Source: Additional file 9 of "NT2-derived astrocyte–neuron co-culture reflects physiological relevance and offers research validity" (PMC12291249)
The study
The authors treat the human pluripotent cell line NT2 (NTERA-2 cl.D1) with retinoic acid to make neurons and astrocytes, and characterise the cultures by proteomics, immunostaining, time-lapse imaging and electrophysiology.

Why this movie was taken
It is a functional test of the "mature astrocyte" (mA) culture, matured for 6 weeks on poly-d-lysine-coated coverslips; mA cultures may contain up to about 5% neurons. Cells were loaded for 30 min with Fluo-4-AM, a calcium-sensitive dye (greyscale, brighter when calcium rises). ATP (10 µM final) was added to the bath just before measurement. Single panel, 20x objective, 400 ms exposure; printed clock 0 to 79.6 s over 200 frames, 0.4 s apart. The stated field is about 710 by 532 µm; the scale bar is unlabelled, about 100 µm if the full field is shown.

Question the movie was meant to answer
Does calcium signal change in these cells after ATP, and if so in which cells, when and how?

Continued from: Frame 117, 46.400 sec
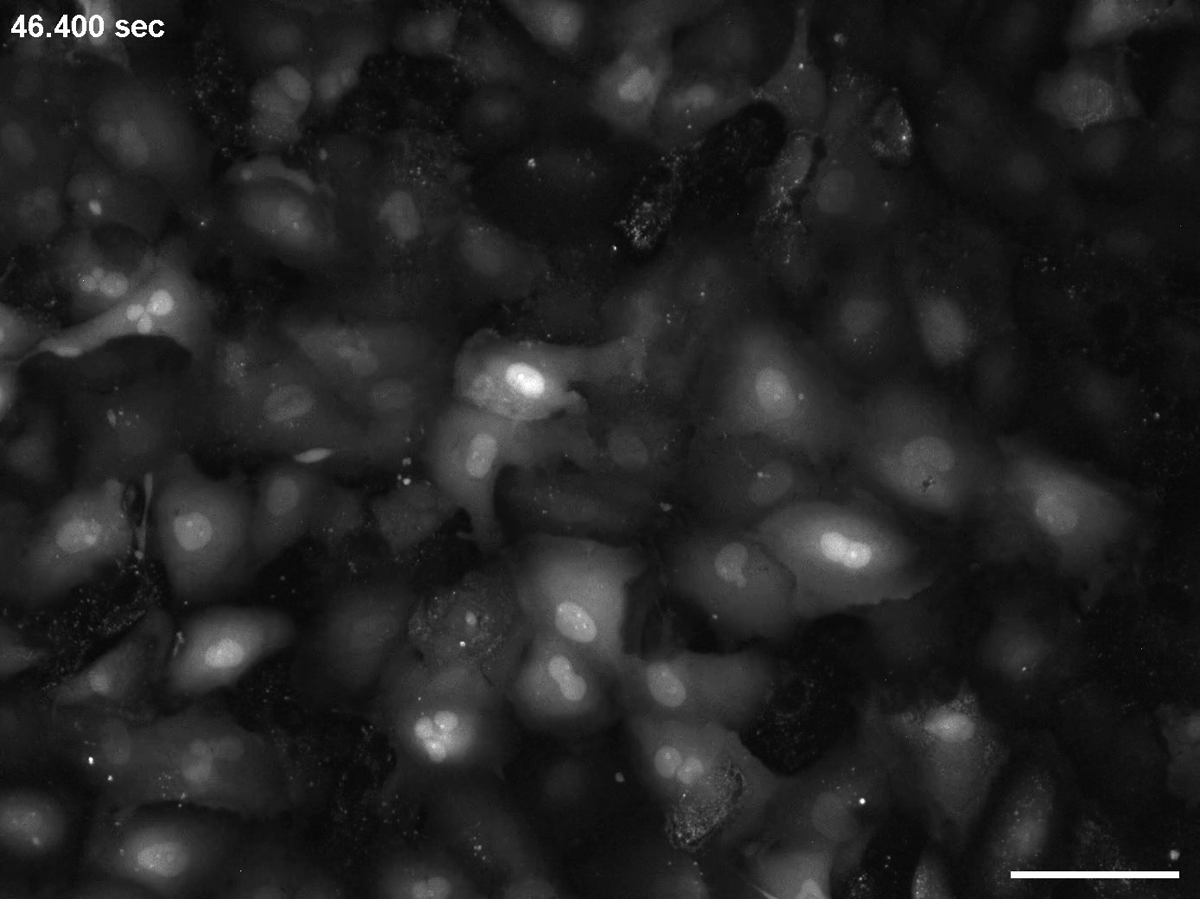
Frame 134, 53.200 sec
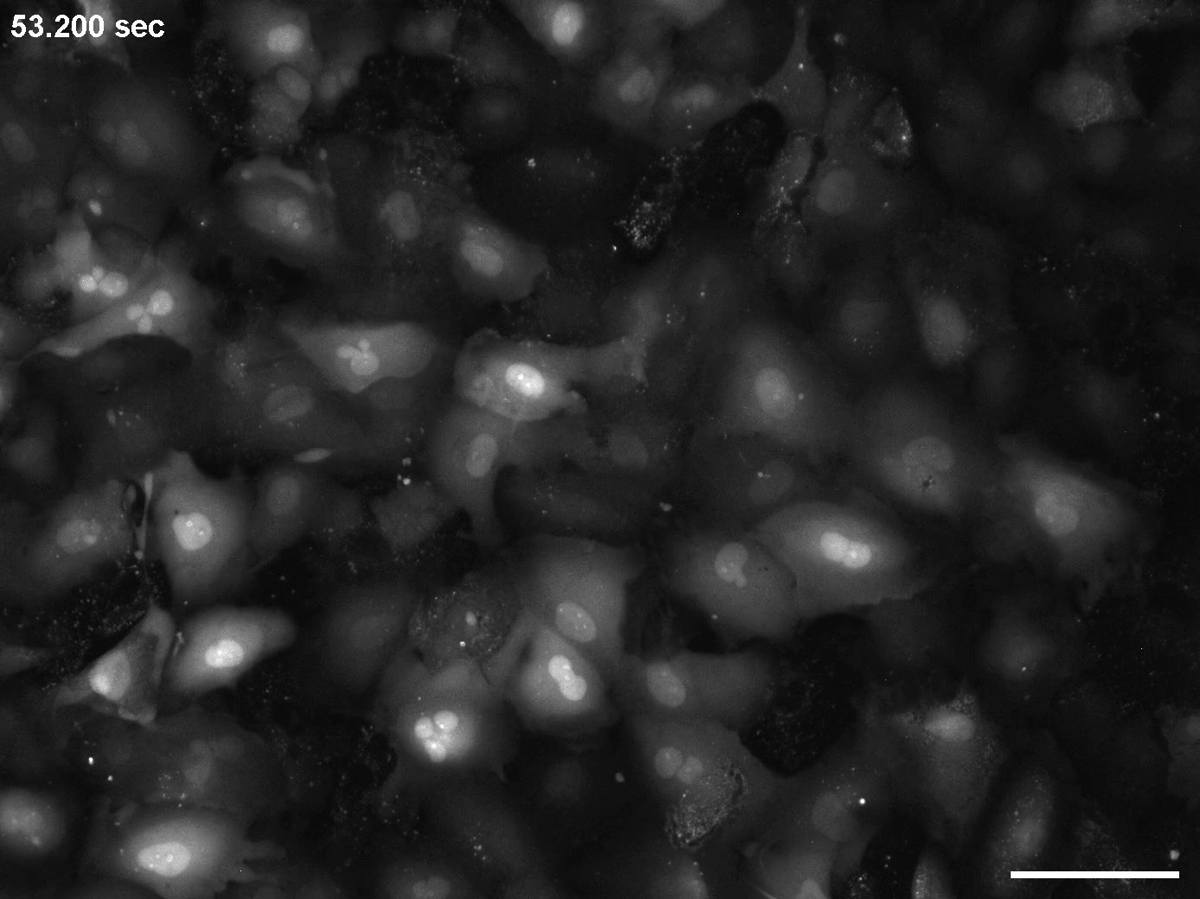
The culture is still recruiting astrocyte-like cells almost 50 s after recording began, and the speed of their calcium rise differs widely. Near the left edge, a triangular cell beside an already bright spindle-shaped one switches on between about 47 and 49 s. Left of the bright central cell, a cell with clustered nuclei instead climbs gradually over about 6 s. The slow rise could mean weaker IP3 production, fewer sensitised release sites or more calcium entry.

The neighbour of the multinucleate left-hand cell, whose nuclei were lit at 46.4 s, now fills through its cytoplasm by about 49 s, so its response continued to build. A cell above the central one rises from about 48 s, and one at the top left switches on between about 50 and 53 s, without an evident wave leading to it. Other rises are repeats: a cell at the top edge that fired near 24 s fires again from about 46 s, and the compact cell at upper left gives its third transient, about 22 s after its second. Cycling within single cells is thus producing activity alongside recruitment.

The first multinucleate cell, which had largely recovered by 32 s, also climbs steadily again. Below the centre, the lower cell of an adjoining pair strengthens as the upper one dims. Even touching cells therefore control release and clearance separately, so any coupling probably triggers calcium release rather than equalising calcium.

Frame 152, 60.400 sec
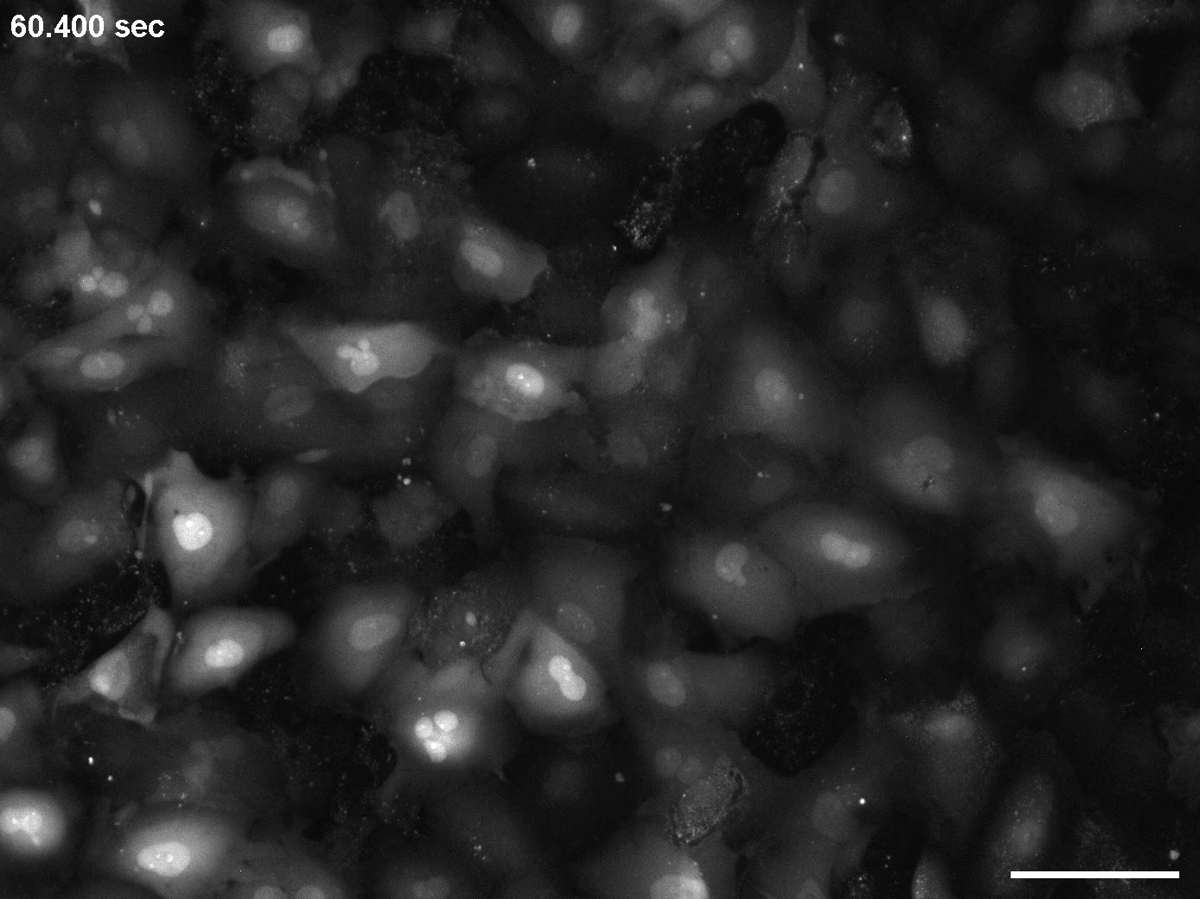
The elongated central cell is firing a second time: it was the first to light in the centre near 12 s, had cleared by about 45 s, and brightens again from about 57 s, with its nucleus plain by 60.4 s. Because it lies at the far end of the bright central cell's extension, this could look like a handover. Yet its process nearest the extension does not lead; nucleus and process rise together, whereas in its first transient the process came first. IP3 crossing from the bright cell therefore remains possible, but a cell repeating on its own cycle explains the event at least as well. The extension itself dims only slightly, in step with the bright cell it belongs to.

Much of the other activity is also repeated. A binucleate cell at the top rises near 58 s, about 31 s after its first response, and the cell left of the speckled one climbs for the third time, over about 4 s. Beside the multinucleate left-hand pair, by contrast, a cell seen at rest until now lights between about 54 and 57 s as the pair fades.

At the lower left, a cell at the edge builds slowly from about 53 to 60 s, and a broad cell above the spindle-shaped one, already active, adds a second step after about 56 s. Slow rises and added steps suggest continuing or renewed release, or calcium entry, rather than one emptying of the stores.

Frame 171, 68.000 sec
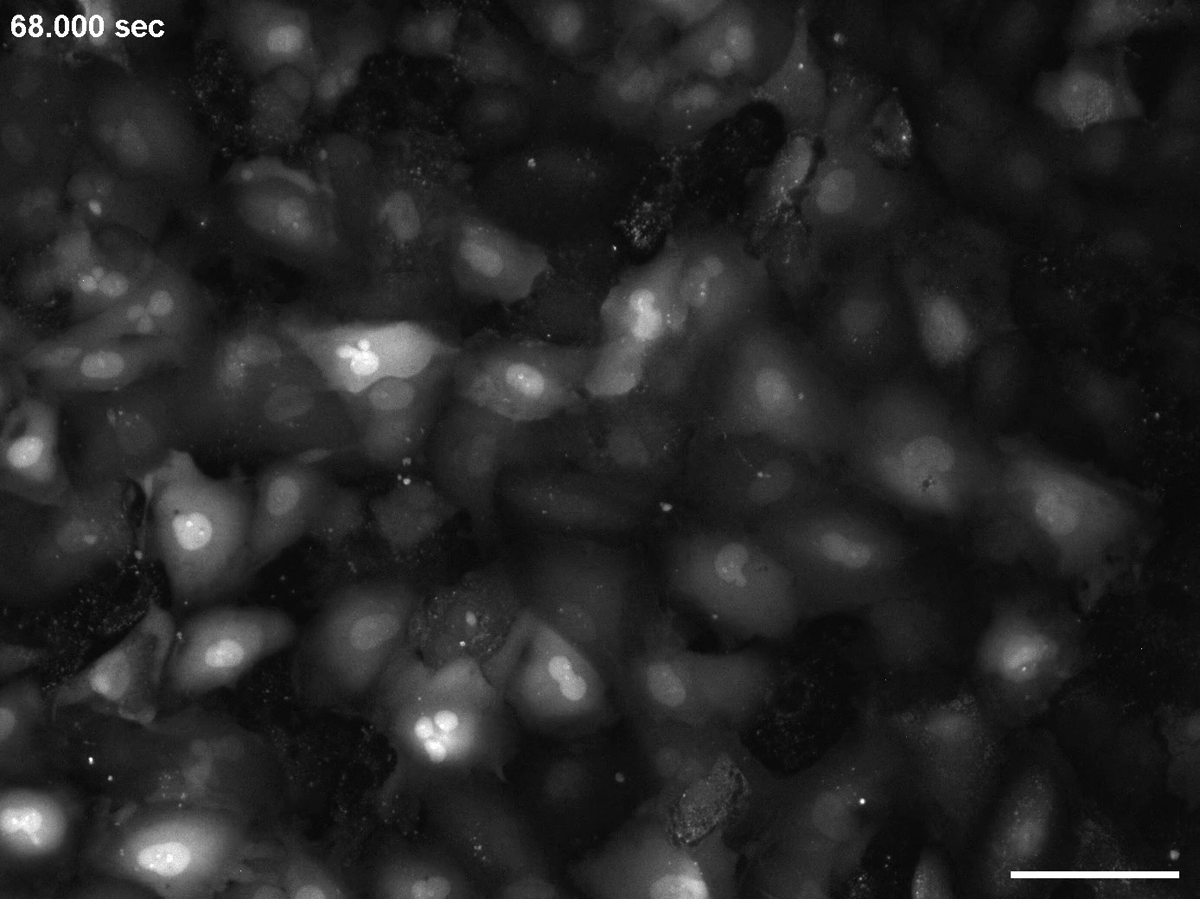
Repeat firing now dominates the centre of the culture, with some order that could still reflect short-range coupling. The elongated central cell keeps strengthening and the neighbour on its far side follows by 68 s, about 7 s later. The same two cells fired in the same order near 14 and 18 s. A trigger passed between them, IP3 or ATP, would explain the repeated order, but two cells with similar cycles of about 50 s would look the same. The bright cell to their left, with its extension, continues to dim; only the extension's far end brightens, where the elongated cell's process meets it.

Left of that bright cell, the cell with clustered nuclei steps up again between about 62 and 64 s and stays high, and the cell touching its lower edge then brightens, its nucleus clear by 68 s. That lower cell already fired near 29 s, when its upper neighbour was quiet, so it does not need this neighbour as a trigger.

Other cells probably reach threshold alone: one at the left edge rises between about 60 and 63 s (an unseen partner outside the field is possible), and one at lower right from about 66 s. The upper cell of the adjoining pair right of centre and the dim cell beside the elongated one below centre keep clearing calcium, so activation still runs alongside recovery.

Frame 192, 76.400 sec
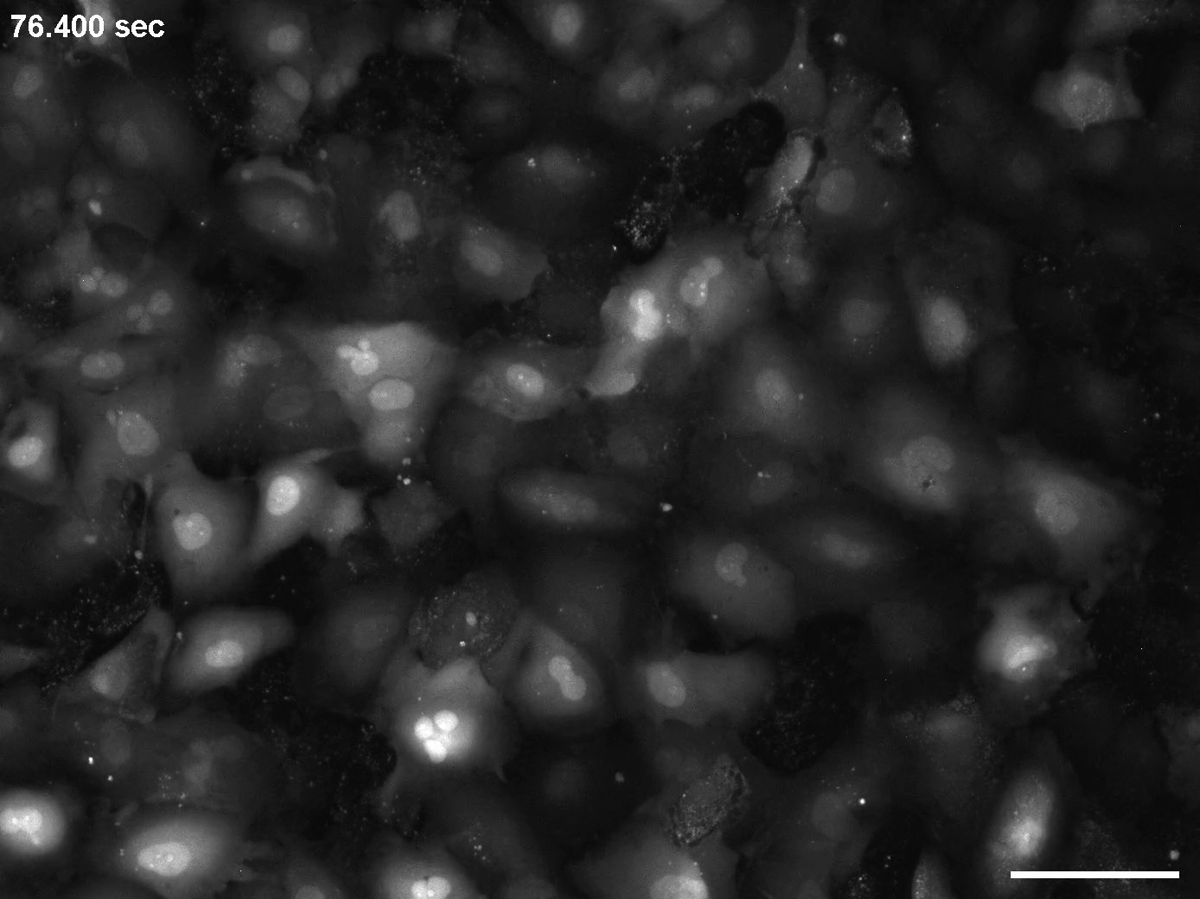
Calcium release continues beyond 70 s, much of it from cells firing again. Left of the central cell, the cell with clustered nuclei fades from about 72 s while the cell at its lower edge climbs in nucleus and cytoplasm. A shared calcium pool would make the two rise and fall together, so each must control its own release and clearance. Because the lower cell fired earlier without its neighbour, its own cycle explains this rise as well as a passed trigger would.

Below this pair, another cell that fired near 16 s climbs slowly from the mid-60s and then steeply after about 72 s; its side extension (or an adjoining cell) follows by 75 s, in the same order as the first time. A neighbour was already active and is now dimming, so coupling is possible. The star-shaped cell near the left edge also rises again by about 71 s, some 53 s after its first response. The slow ramp before a steep rise fits calcium or IP3 building until release becomes self-sustaining.

An elongated cell at lower right, not clearly active before, rises steeply from about 74 s without an obvious trigger nearby, so first responses still occur.

The far-side cell in the central group builds until about 74 s, while several others clear. With no common peak or return to rest, the culture remains asynchronous; sustained ATP or intrinsic oscillation could keep the cells cycling, each with its own timing.

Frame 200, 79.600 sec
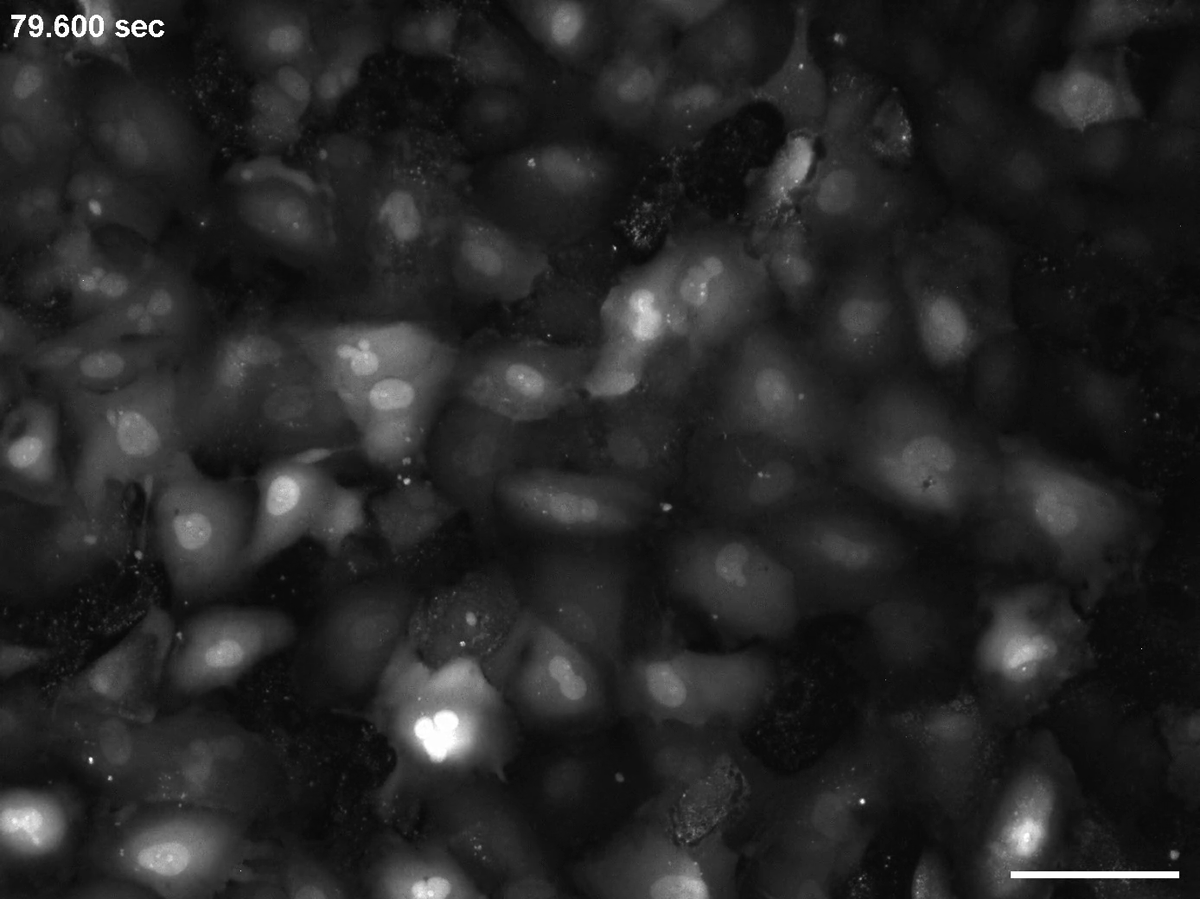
The brightest astrocyte-like cell, below the speckled one, is adding a further calcium rise to an already high level. Its clustered nuclei intensify from about 76.4 to 78 s, then its upper cytoplasm brightens and stays high, the same outward order as in its first response. Renewed IP3-driven release or calcium entry could do this, so its stores are probably not empty; saturated nuclei hide the true peak. Its neighbours do not follow: the speckled cell, still raised since its own slow response, stays unchanged, and the binucleate cell beside it dims slightly, so contact alone does not pass the signal on.

The elongated cell at lower right continues to strengthen around its nucleus. The elongated one below centre is clearly firing again, about 56 s after its first transient, and at least one cell near the top also brightens for a second time, while several earlier responders fade. Activation and clearance still run side by side.

Recording ends with the culture still active. Many cells show calcium transients in the presence of ATP, several more than once, with staggered onsets, variable durations and no culture-wide wave. The P2Y–IP3 route and gap-junction coupling remain inferences, and without a pre-ATP baseline, some activity may be spontaneous.

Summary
Fluo-4 reports cytosolic calcium in a near-confluent sheet of NT2-derived astrocyte-like cells already exposed to ATP. In cultured human fetal astrocytes, ATP acts through P2Y1 and P2Y2 receptors, IP3-driven ER release and store-operated entry (PMC5601250); pumps then clear the calcium. At 0 s most cells are dim and one is bright. That cell fades from the first frame, losing half of its excess by about 7 s, while a multinucleate cell rises. From 11 to 19 s about a dozen scattered cells switch on, rising fast and decaying slowly. In several, the rise travels through the cell, for example along the elongated cell below centre at about 12 µm/s, or from a process into the body near 43 s. Activity continues to 79.6 s, with no common peak or culture-wide wave, and more cells are raised in the last 20 s than in the first 20 s.

Many late rises are repeats rather than recruitment. Of about 60 responding sites, roughly a third rise at least twice, at intervals of 13 to 60 s (median near 37 s). Several apparent handovers near 60 to 75 s are second transients of cells that fired at 12 to 30 s. Across the field, neighbouring cells (centres within about 70 µm) do not fire closer in time than chance would give. Some individual rises do start at a border with an active cell, so rare local coupling is possible but not established.

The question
Partly answered. Calcium clearly changes in the presence of ATP: many astrocyte-like cells throughout the field brighten and dim on separate schedules, with some repeating and some staying high. Even a speckled, dark cell responds, from about 38 s. First responses are spread from 2 s to beyond 70 s. Opposite changes in different cells, and steady cell-poor areas, rule out a general drift in brightness.

The movie does not show that ATP caused it, because ATP was added before recording and there is no baseline, vehicle or blocker control. The lack of one early burst makes a simple synchronous ATP response less obvious. In other NT2 astrocyte cultures, cells oscillate spontaneously about every 93 s, and sustained ATP raises the number showing regular oscillations (PMC3342170), so both readings fit. Nor does the movie identify responders as astrocytes rather than the few possible neurons, or give calcium concentrations.

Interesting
1. Single cells cycle. A compact cell at upper left fires four times, about 20 to 26 s apart, a cell at the top edge three times, and several others twice, about 50 s apart. This could be IP3-driven oscillation, with stores refilling between releases. The repeats are clear; a regular rhythm is supported in the first cell but uncertain where there are only two events. Record for 10 minutes before and after ATP, then add P2Y or phospholipase C blockers.

2. Many responders have clustered or lobed nuclei. They could be multinucleate or polyploid cells from failed division or fusion, or have reshaped single nuclei. Their appearance is clear, but the cause is not. Stain DNA, lamin and membranes with GFAP, and measure DNA content.

3. The brightest multinucleate cell shows two different rises. It peaks near 8 s, loses about three quarters of that rise by 32 s, then climbs slowly for some 35 s and jumps after 76 s. The fast phases look like ER release; the slow climb could be calcium entry, weak continuing release or failing clearance. The time course is clear; the mechanism is a guess, and saturation hides the peaks. Remove external calcium or block store-operated entry, use ratiometric Fura-2, and check viability afterwards.

